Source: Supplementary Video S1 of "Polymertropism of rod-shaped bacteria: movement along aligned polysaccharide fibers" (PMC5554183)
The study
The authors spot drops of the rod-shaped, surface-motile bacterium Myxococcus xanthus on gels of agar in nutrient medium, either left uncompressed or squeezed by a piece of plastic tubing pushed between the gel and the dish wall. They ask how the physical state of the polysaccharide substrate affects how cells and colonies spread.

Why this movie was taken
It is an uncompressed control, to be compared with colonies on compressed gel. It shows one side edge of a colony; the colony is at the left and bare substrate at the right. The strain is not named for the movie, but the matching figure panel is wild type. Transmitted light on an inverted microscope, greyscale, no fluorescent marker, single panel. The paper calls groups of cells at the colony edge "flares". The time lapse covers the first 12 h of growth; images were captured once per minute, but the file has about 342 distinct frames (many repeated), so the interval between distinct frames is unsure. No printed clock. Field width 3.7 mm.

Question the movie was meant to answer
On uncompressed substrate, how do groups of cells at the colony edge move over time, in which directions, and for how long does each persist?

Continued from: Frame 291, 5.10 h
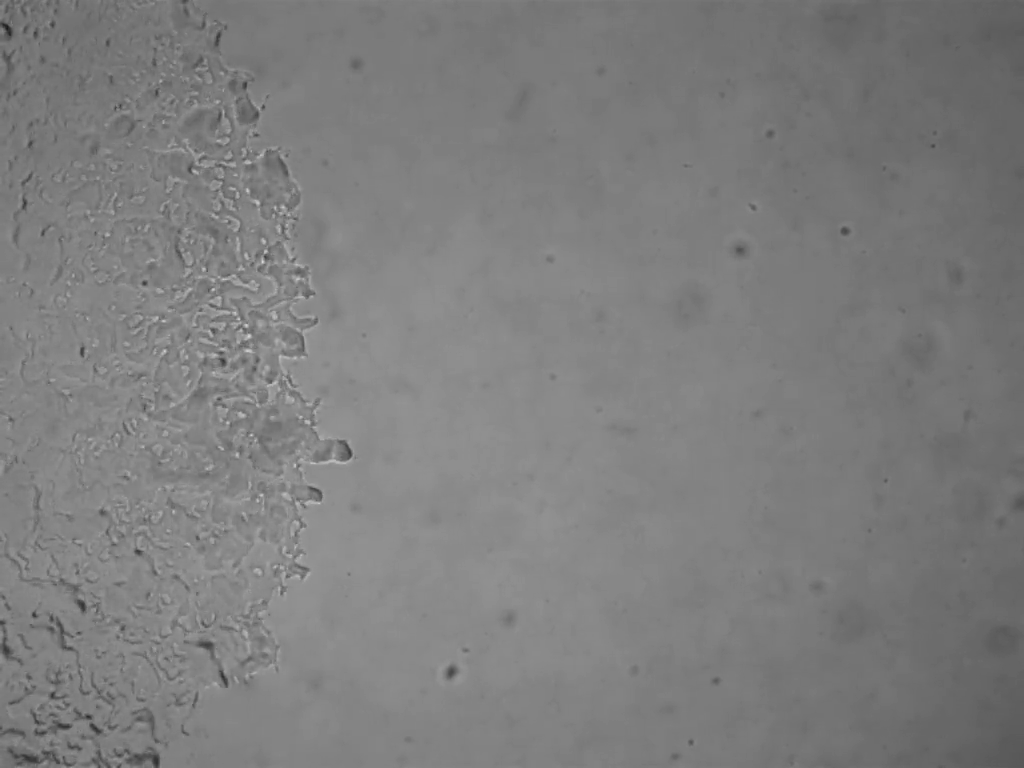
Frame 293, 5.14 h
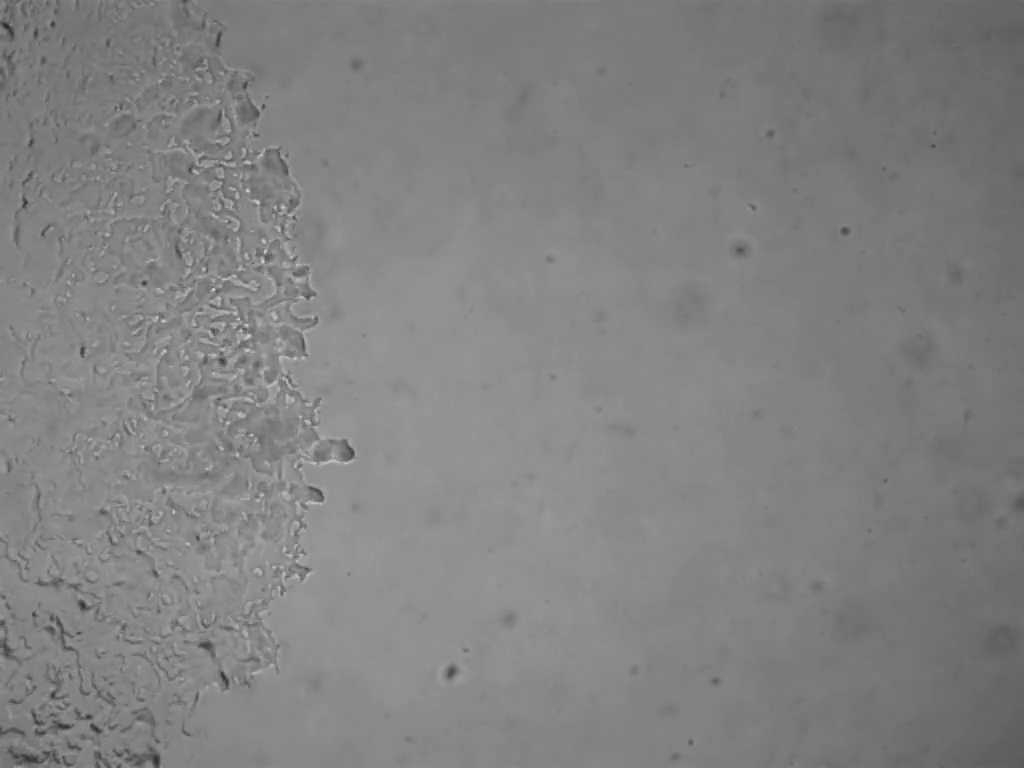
The two slender flares are still pushing outward while the rest of the edge holds. Over about two minutes the leading mid-arc finger gains roughly 10 µm, close to the limit of what can be judged here but consistent with its earlier 2-3 µm/min or slightly faster. Its blunt tip becomes more tapered toward one side, and the finger below it creeps out by a few micrometres with a similarly slanted tip. Cells at each front are probably not advancing equally, so small differences in pilus pulling or alignment reshape the tip before they change the group's heading.

The neighbouring stalled heads and the hooked projection above keep their outlines, so these groups have not regained outward travel. Inside, the network behind the edge is largely unchanged and only a few thin clumps far from the margin shift slightly. Any supply of cells to the fingers therefore runs without visible rearrangement on this timescale.

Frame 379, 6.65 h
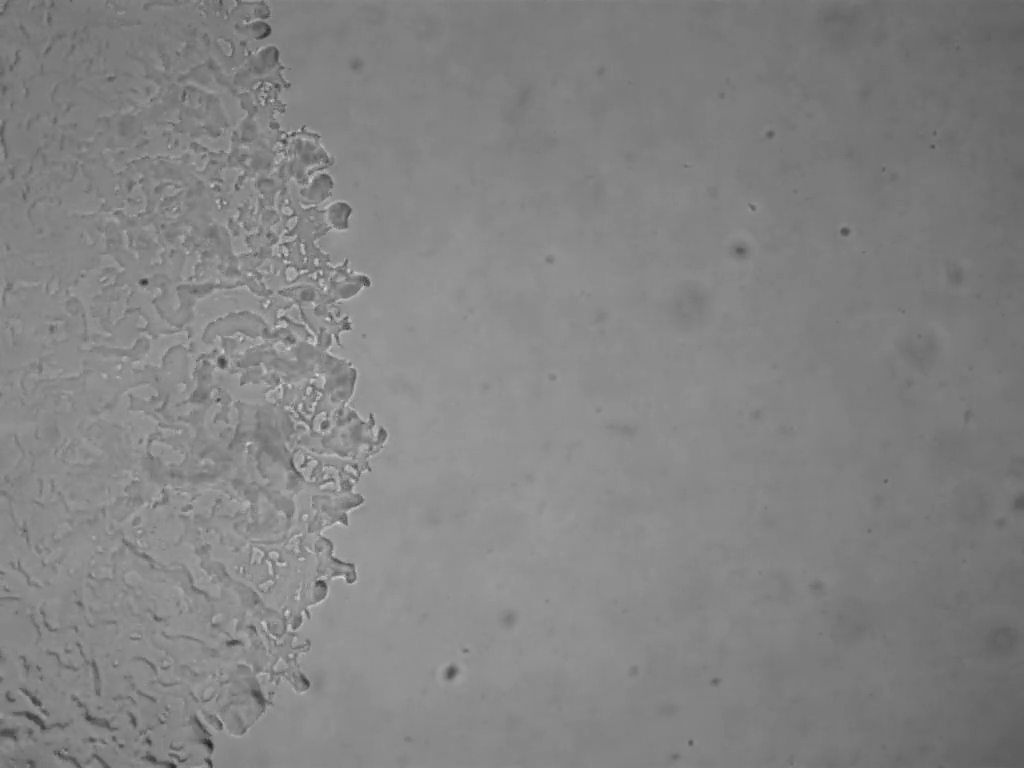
The colony is now expanding through many short-lived flares in relay, so the narrowing to a few slender fingers was temporary. The leading mid-arc finger gains about 60 µm more by 5.65 h, at roughly 2 µm/min, but from about 5.3 h its front bends along the edge. Its head then rounds up, swings back toward its neighbours and spreads by 6.4 h into a ragged, lacy patch that merges with them. It held its outward heading for roughly 50 min before turning, probably because leading cells followed neighbours or reversed, with no imposed grain to steer them.

Meanwhile new heads form above and below. The whole visible edge takes part, advancing about 140-220 µm in 1.5 h, nearly 2 µm/min on average, and the lowest margin, which had held, gains most. There two heads emerge side by side by about 5.5 h and merge into a broad lobe that flattens while still creeping outward.

Spent flares leave networks that later groups extend from, perhaps reusing slime and cells. Behind them the layer smooths further, probably as cells fill gaps, while ridges persist in the lower interior.

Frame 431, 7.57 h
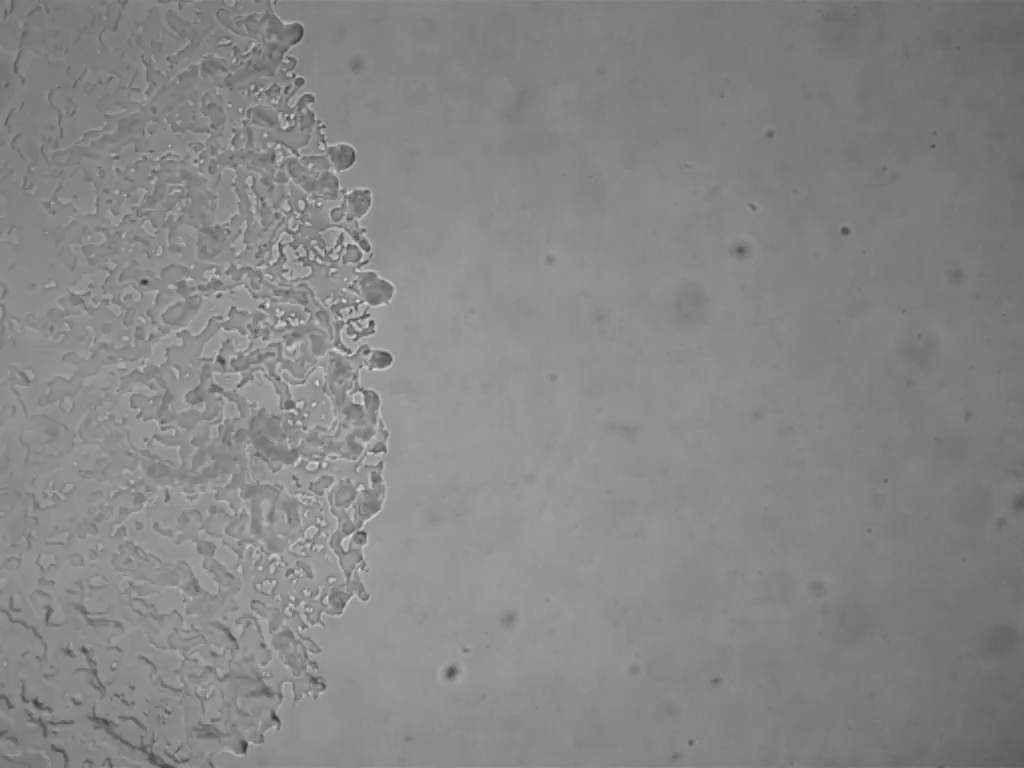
The colony keeps expanding by relay, but its foremost mid-arc groups now stall while neighbours catch up, so the edge evens out instead of sending out a dominant flare. The upper-middle head keeps its identity and roughly outward heading for all 55 min, gaining about 80-90 µm. A new head buds just below it at about 7.1 h and travels about 70 µm at 2-3 µm/min. Further down, a pointed finger rounds up, pushes out until about 7.3 h, then widens along the edge and merges with its neighbours. The most advanced group at 6.65 h curls and flattens with almost no gain.

Behind these heads, thick cell masses draw apart into strands and terraces, and the smooth spaces between them widen. These spaces are dotted with small patches that are bright inside and dark outside, the reverse of a cell mass on gel, so they are probably a thin cell layer with gaps in it rather than emptied gel holding islands. Cells may be leaving these areas to feed new heads or bundling together; fluid loss could contribute. A brief focus change exaggerates the sharp outlines at the end. Ridges in the lower interior thin, again suggesting transient cell piles.

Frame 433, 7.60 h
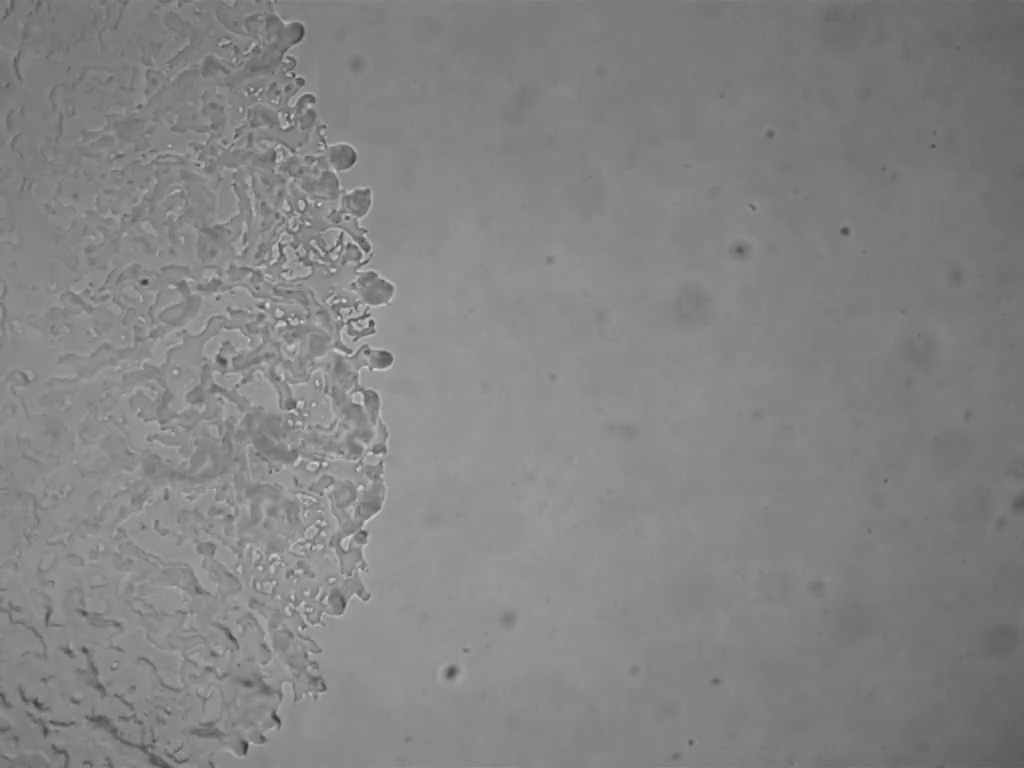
The edge groups hold their positions over these two minutes, and the heads reshape more than they travel. The foremost mid-arc group keeps its tip in place, which fits its stall, and the two rounded heads budding above and below it gain no more than a few micrometres, about what 2-3 µm/min would allow and too little to judge.

The head just above the foremost group squares off, with a corner at its outer side, while the small round lump behind it shrinks to a ragged remnant. Its cells have probably joined the head or spread into the surrounding layer. The head below becomes slightly more elongated and smoother at its neck, perhaps because cells are aligning along its outward path.

Deeper in, many fine outlines soften together, back to how they looked a few minutes ago. Such a widespread, immediate reversal points to focus rather than to cells closing gaps. The smooth spaces near the edge and the bright gaps within them remain, so those are probably real.

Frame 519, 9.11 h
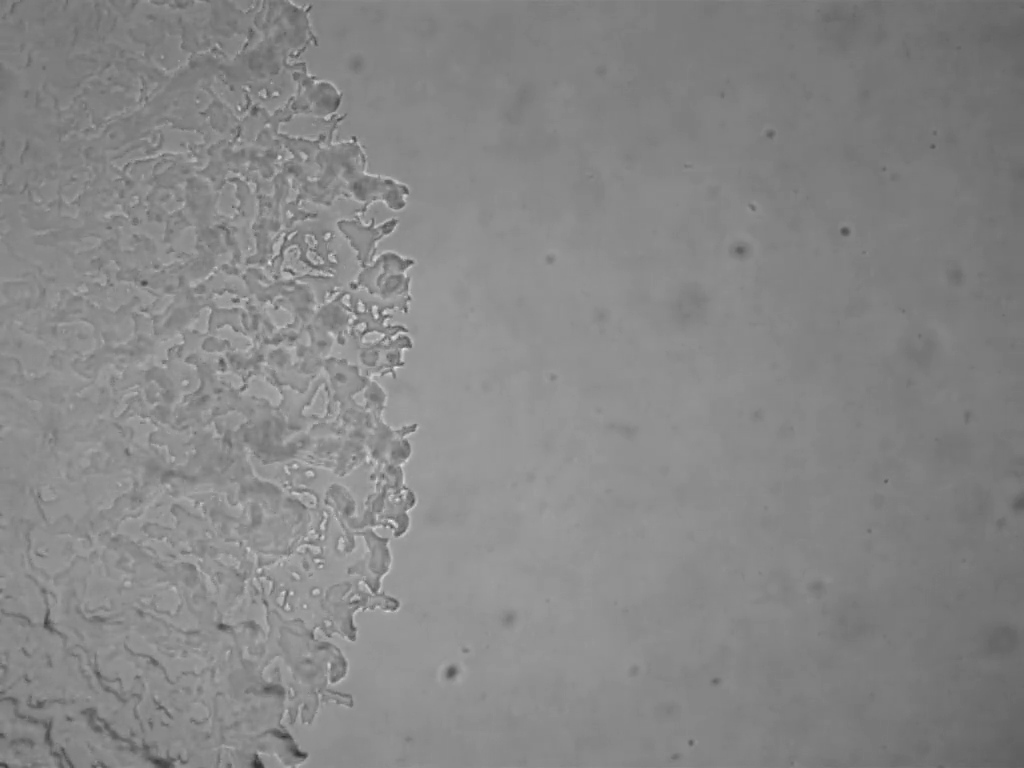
The colony is now creeping outward along nearly its whole visible edge, so the relay persists without a dominant flare. Most of the front gains about 70-135 µm in 1.5 h, near 1 µm/min and slower than the earlier surge. The squared head in the upper-middle gains most there, extending by about 8.4 h into a flare that keeps an outward heading as its tip bends, then becoming lumpy. The foremost mid-arc group is not permanently stalled: it creeps on about 70-80 µm. The rounded head below it advances until about 8.6 h, then breaks into ragged strands. Its cells probably spread or reverse in different directions once cohesion fails.

Narrow spurs and small curved heads appear along the lower-middle edge, and the lowest edge pushes out with a dark, curled tip, so new outlets keep replacing spent ones.

Behind the lower-middle front, a smooth space widens, still dotted with bright-rimmed gaps. This is probably a thin cell layer left as the thicker masses move ahead faster than cells pile up behind them. Ridges near the lower corner link into longer lines, probably bundled cells.

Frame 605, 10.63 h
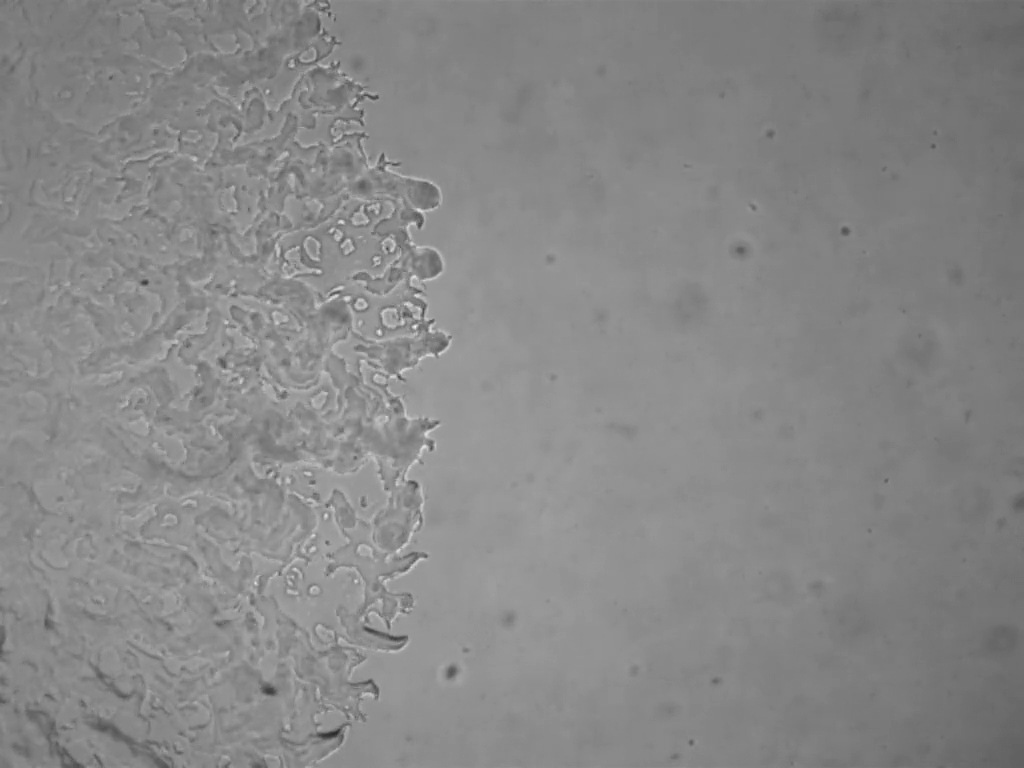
The colony is still expanding by relay, but two upper-middle flares now keep their identity and outward heading for about 1.5 h, as long as any group so far. Each gains roughly 110-120 µm, mostly before 9.95 h. Their pointed tips then round into smooth dark heads and slow below 1 µm/min, probably because cells pile up at the front while pili and wetting fluid hold them together. The pointed flare below gains about 130-150 µm, rounding briefly near 10.3-10.4 h before becoming ragged. The blunt mid-arc head frays into spurs after 9.9 h, and the round head near the top does so progressively, so cohesion remains temporary. A narrow dark crescent persists on the lower edge, bent along it, showing that headings still vary.

Behind the upper heads, ragged strands become smooth areas enclosing rounded, bright patches. Each patch is bright inside and dark outside, opposite to the thick heads, so these are probably holes in a thin cell layer. In other work, *M. xanthus* monolayers open holes where cell alignment is disrupted so that cells flow away (PMC11754464); that is possible here, but alignment cannot be seen. Lower ridges fade again, consistent with transient piles.

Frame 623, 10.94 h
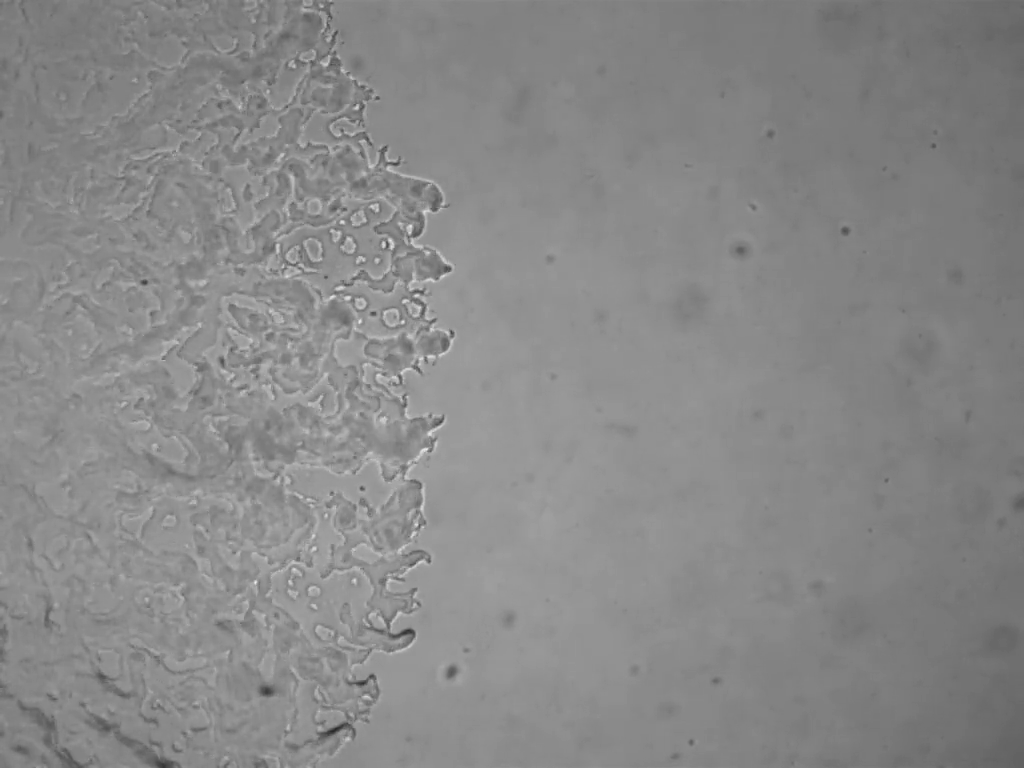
The flares keep their places and roughly outward headings while their fronts switch form within about 19 minutes. The two upper rounded heads lose their smooth outlines: the lower of them sharpens by about 10.7 h and gains roughly 30 µm (under 2 µm/min), while the upper becomes notched, with a small point but little advance. The flare below does the reverse, drawing its ragged tip into a rounded lobe. Rounding therefore looks like a passing state rather than the end of a flare. Cells probably alternate between piling up inside a fluid-bound front and breaking out as a few aligned leaders; changes in wetting fluid could help.

Headings still vary without an imposed grain. The mid-arc tip bends along the edge, the lower hook curls the other way, and the dark crescent swells at its tip into a blunt head that moves outward about 30 µm.

Behind the upper heads, most rounded bright patches stay put, as holes in a slow-changing layer would.

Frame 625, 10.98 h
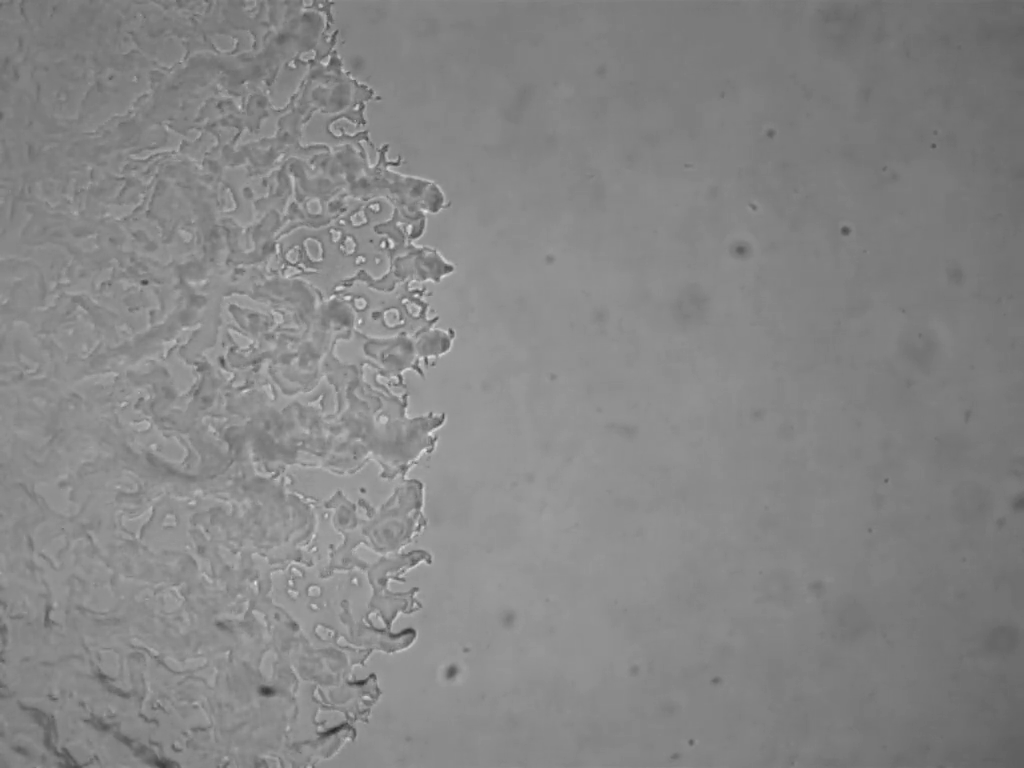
The flares make no measurable headway in these two minutes. Every tip, from the rounded upper head to the hook and the blunt, curved head near the lower edge, keeps its place and heading. At the 1-2 µm/min typical of recent hours, a tip would gain only a few micrometres, so this neither shows a stall nor breaks the groups' persistence.

Cells do seem to shift within the groups. Behind the third flare from the top, the waist between the trailing mass and the rounded front lobe persists, while dark outlines inside the trailing mass change shape. In the broad lower-middle head, the concentric outlines already present hold their arrangement with only slight changes, and its outer edge barely moves. They are probably mounds or terraces of cells stacked on a thinner layer, held by pili and wetting fluid, and they last longer than two minutes.

The rounded bright patches and larger smooth spaces hold still, so the trailing layer is again slower to change than the groups ahead of it.

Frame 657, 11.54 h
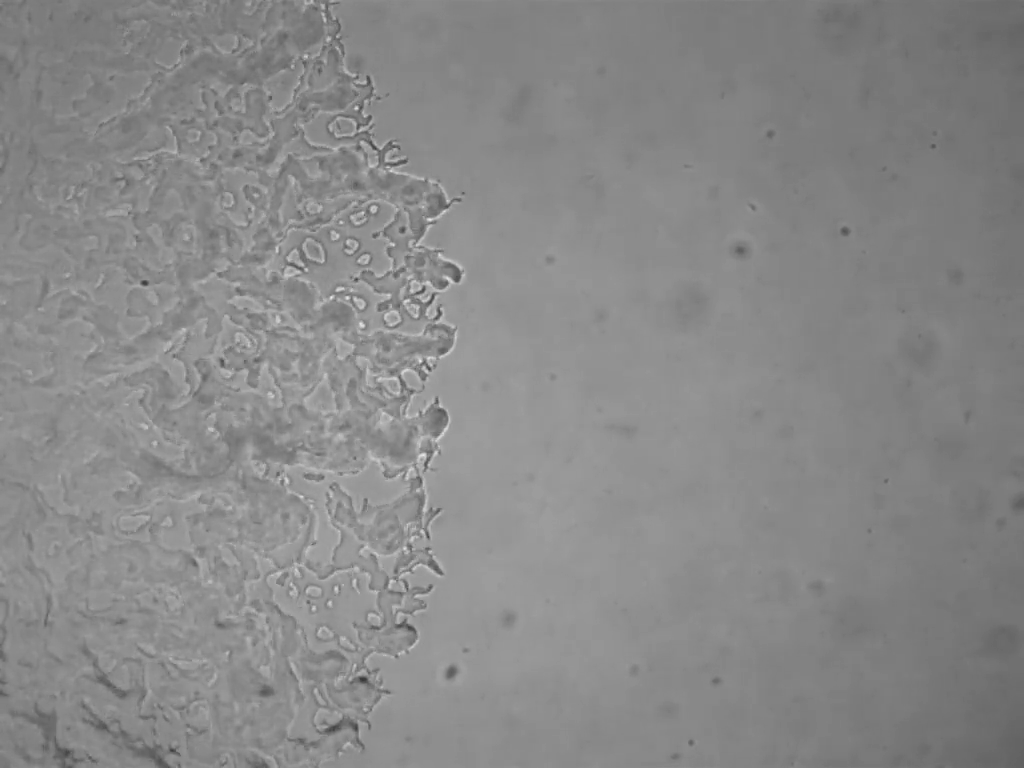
The flares keep their outward headings, but their fronts reorganise faster than they travel: most tips gain only about 15-45 µm in 34 min, roughly 1 µm/min or less. The upper flare releases a thin stream from its head, reaching some 60 µm ahead by the end, so a few aligned cells can leave a rounded front without the whole mass following. The second flare's point briefly forks, then rounds into a curled head. The third loses its waist by about 11.2 h and becomes one elongated body, so the separate mounds were transient. The bent mid-arc tip rounds up, while the hook below straightens into an outward point. Rounding and breakout therefore remain reversible, probably as pilus contacts, reversals and wetting fluid shift.

The blunt lower head spreads and loses its dark rim with almost no gain, probably as piled cells thin out. Behind the broad lower-middle head, a clear channel opens early and persists between bright-edged thicker masses, consistent with cells withdrawing into those masses and leaving a thin layer or bare gel; draining fluid could contribute.

